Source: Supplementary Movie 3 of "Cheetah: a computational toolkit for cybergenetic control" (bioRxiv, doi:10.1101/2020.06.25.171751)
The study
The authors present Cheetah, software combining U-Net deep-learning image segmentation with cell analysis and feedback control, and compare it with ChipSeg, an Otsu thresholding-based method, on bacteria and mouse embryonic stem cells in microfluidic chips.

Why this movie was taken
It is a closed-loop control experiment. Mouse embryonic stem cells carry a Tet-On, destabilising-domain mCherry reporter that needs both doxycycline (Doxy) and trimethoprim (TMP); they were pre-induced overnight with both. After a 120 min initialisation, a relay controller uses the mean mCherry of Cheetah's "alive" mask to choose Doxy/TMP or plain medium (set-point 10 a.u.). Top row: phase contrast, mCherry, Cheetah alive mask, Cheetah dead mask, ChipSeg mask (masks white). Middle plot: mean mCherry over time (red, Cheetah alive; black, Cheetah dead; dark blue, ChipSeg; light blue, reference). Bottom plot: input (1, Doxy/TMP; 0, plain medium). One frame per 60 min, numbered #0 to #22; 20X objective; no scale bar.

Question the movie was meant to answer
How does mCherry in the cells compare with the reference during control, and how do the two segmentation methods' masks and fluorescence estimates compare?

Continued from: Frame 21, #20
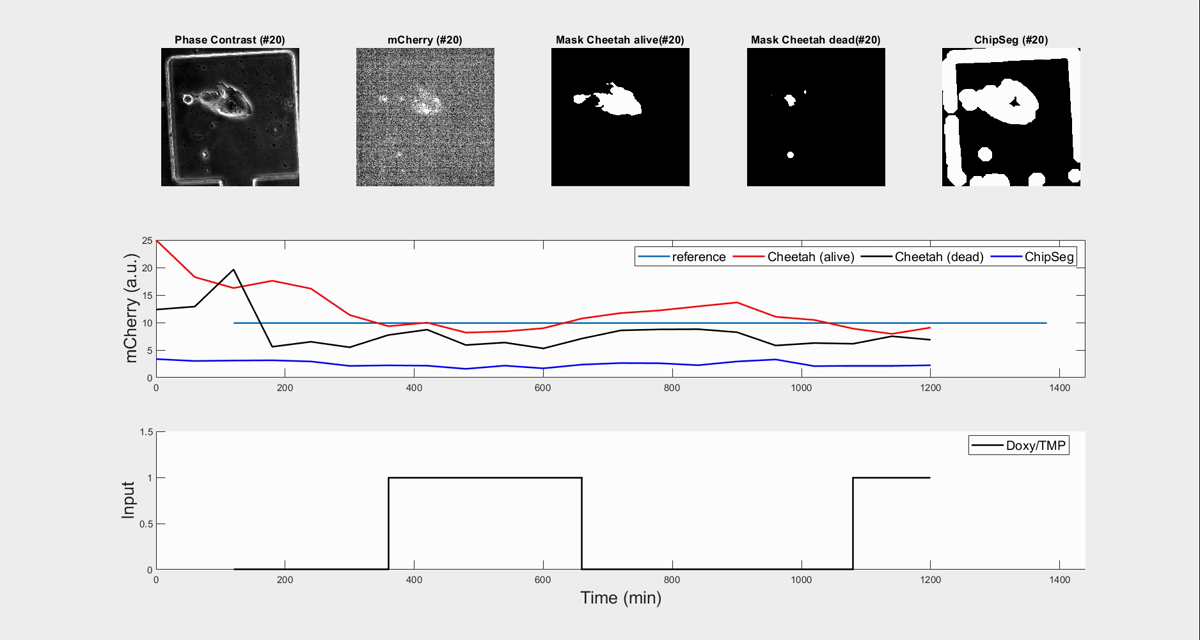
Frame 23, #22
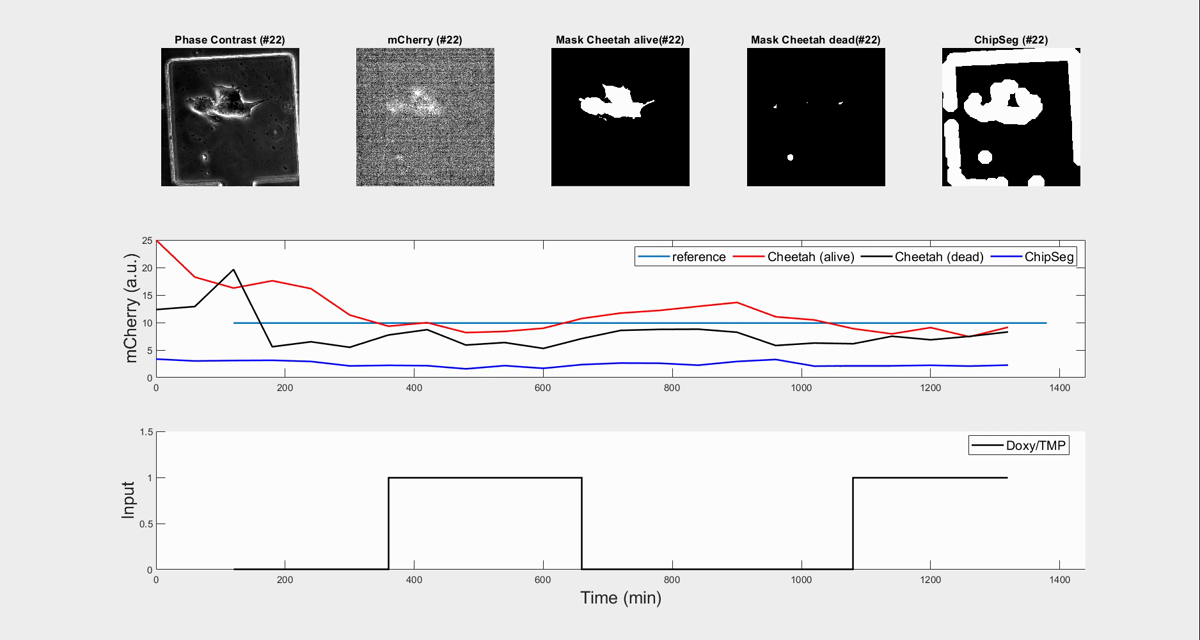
The cells have not yet climbed back to the set-point after four hours of Doxy/TMP, but a second recovery is probably starting. The live-cell mean falls from about 9 to 7.5 a.u. at 1260 min, then returns to about 9, so the upturn at 1200 min was not sustained resynthesis. The last rise is different: the live-cell area is unchanged between 1260 and 1320 min, so the gain of about a fifth cannot come from contraction. The first pulse also reached about 9 a.u. after four hours, consistent with the same slow rebuilding of mRNA and mature mCherry.

The rounded cell flattens at the colony's edge and rejoins it as the mean dips, arguing against lasting detachment. The live-cell area grows by about a quarter in that hour while mean times area holds, so the dip is spreading, not loss. The colony then reshapes into lobes with a pointed process. The dead-class mean gains nearly 1 a.u. too, but ChipSeg's wall-dominated mean gains only about 0.2, so shared background explains little. At 1260 min the live and dead means coincide, which compares a thinly spread colony with a small compact cell; the colony still stands out in mCherry from its surroundings.

Cheetah now calls the junction alive, supporting a labelling error. ChipSeg stays near 2 a.u., still dominated by walls. Overall, Cheetah-guided control gives slow swings around the reference, as earlier relay runs with hourly sampling of this reporter did (PMC6775159).

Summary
These mouse embryonic stem cells make mCherry when doxycycline switches on transcription and keep it when TMP shields the destabilising domain. The controller can only add or remove both drugs, so the cells' own turnover sets the pace. Live-cell mCherry starts near 25 a.u. and falls to about 16 by 120 min, when plain medium begins; that first fall is spreading, because mean times live-cell area does not drop. The mean holds for two hours, then drops to 11.5 at 300 min and 9.4 at 360 min, when Doxy/TMP returns. Over those four hours without drug mean times area loses about 54%, in line with the 80% loss in 8 h measured for this reporter elsewhere (PMC6775159). The signal sinks to about 8 before recovering to 10.8 at 660 min. After drug withdrawal it keeps rising to 13.7 at 900 min, then falls below 10 by 1080 min. The second drug pulse leaves it near 9 at 1320 min. These delays probably reflect leftover mRNA and drug, mCherry maturation and slow rebuilding of expression. The colony repeatedly rounds and spreads, which alters signal per pixel and causes several of the mean's hourly dips and bumps (#2, #5, #8, #19–#21).

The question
The movie partly answers it. Under control, Cheetah's live-cell mCherry comes down to the 10 a.u. reference and swings around it, from roughly 7.5 to 13.7 after the first crossing (#6–#22), but it does not settle and ends slightly low. Such swings were also reported for this reporter under relay control with hourly sampling (PMC6775159). Cheetah's alive mask mostly follows the colony, with lapses at the rounded neighbour (#0) and the thin extension and its junction (#17–#20). ChipSeg includes chamber walls throughout and sometimes omits colony interior (#13, #14, #20–#22). Only about 8 to 22% of its mask overlaps Cheetah's live cells, which explains an estimate of about 1.6–3.4 a.u. that barely tracks the colony. Because that mask is mostly background, its flat trace also shows that no shared background shift drives the live-cell swings. The comparison of the masks is clear. Without manual masks, a matched uncontrolled colony or replicates, accuracy and control benefit cannot be measured.

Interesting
First, mean mCherry rises for four hours after the second drug withdrawal (#11–#15), and mean times area for three, although TMP loss should expose the protein quickly. Retained drug, long-lived mRNA or slow maturation could explain this; partial persistence of protein stability after TMP removal has been proposed for this system (PMC6775159). I am fairly confident of the lag, not its cause; withdrawing each drug separately, with mRNA measurements, would test it.

Second, the rounded neighbour, mostly called dead at #0, is called alive from #1, shows mCherry, meets the colony by #11 and elongates toward it at #12. The colony's mask then grows by at least the neighbour's area. It may be a loosely attached living cell that rejoined. I am fairly confident it was not dead; hourly frames leave its fate uncertain. A viability dye with faster imaging would test this.

Third, the live-cell area more than doubles over 22 h, but not steadily: it rises by 80% in the first two hours, shrinks to near its starting value at #7 and then doubles by #22. Rounded cells appear in the colony at #4, #6–#7, #15 and #17, so divisions are possible, but none is seen, and spreading alone moves area this much. Confidence in net growth is low to moderate; a nuclear marker with z-stacks would separate cell number from spreading.

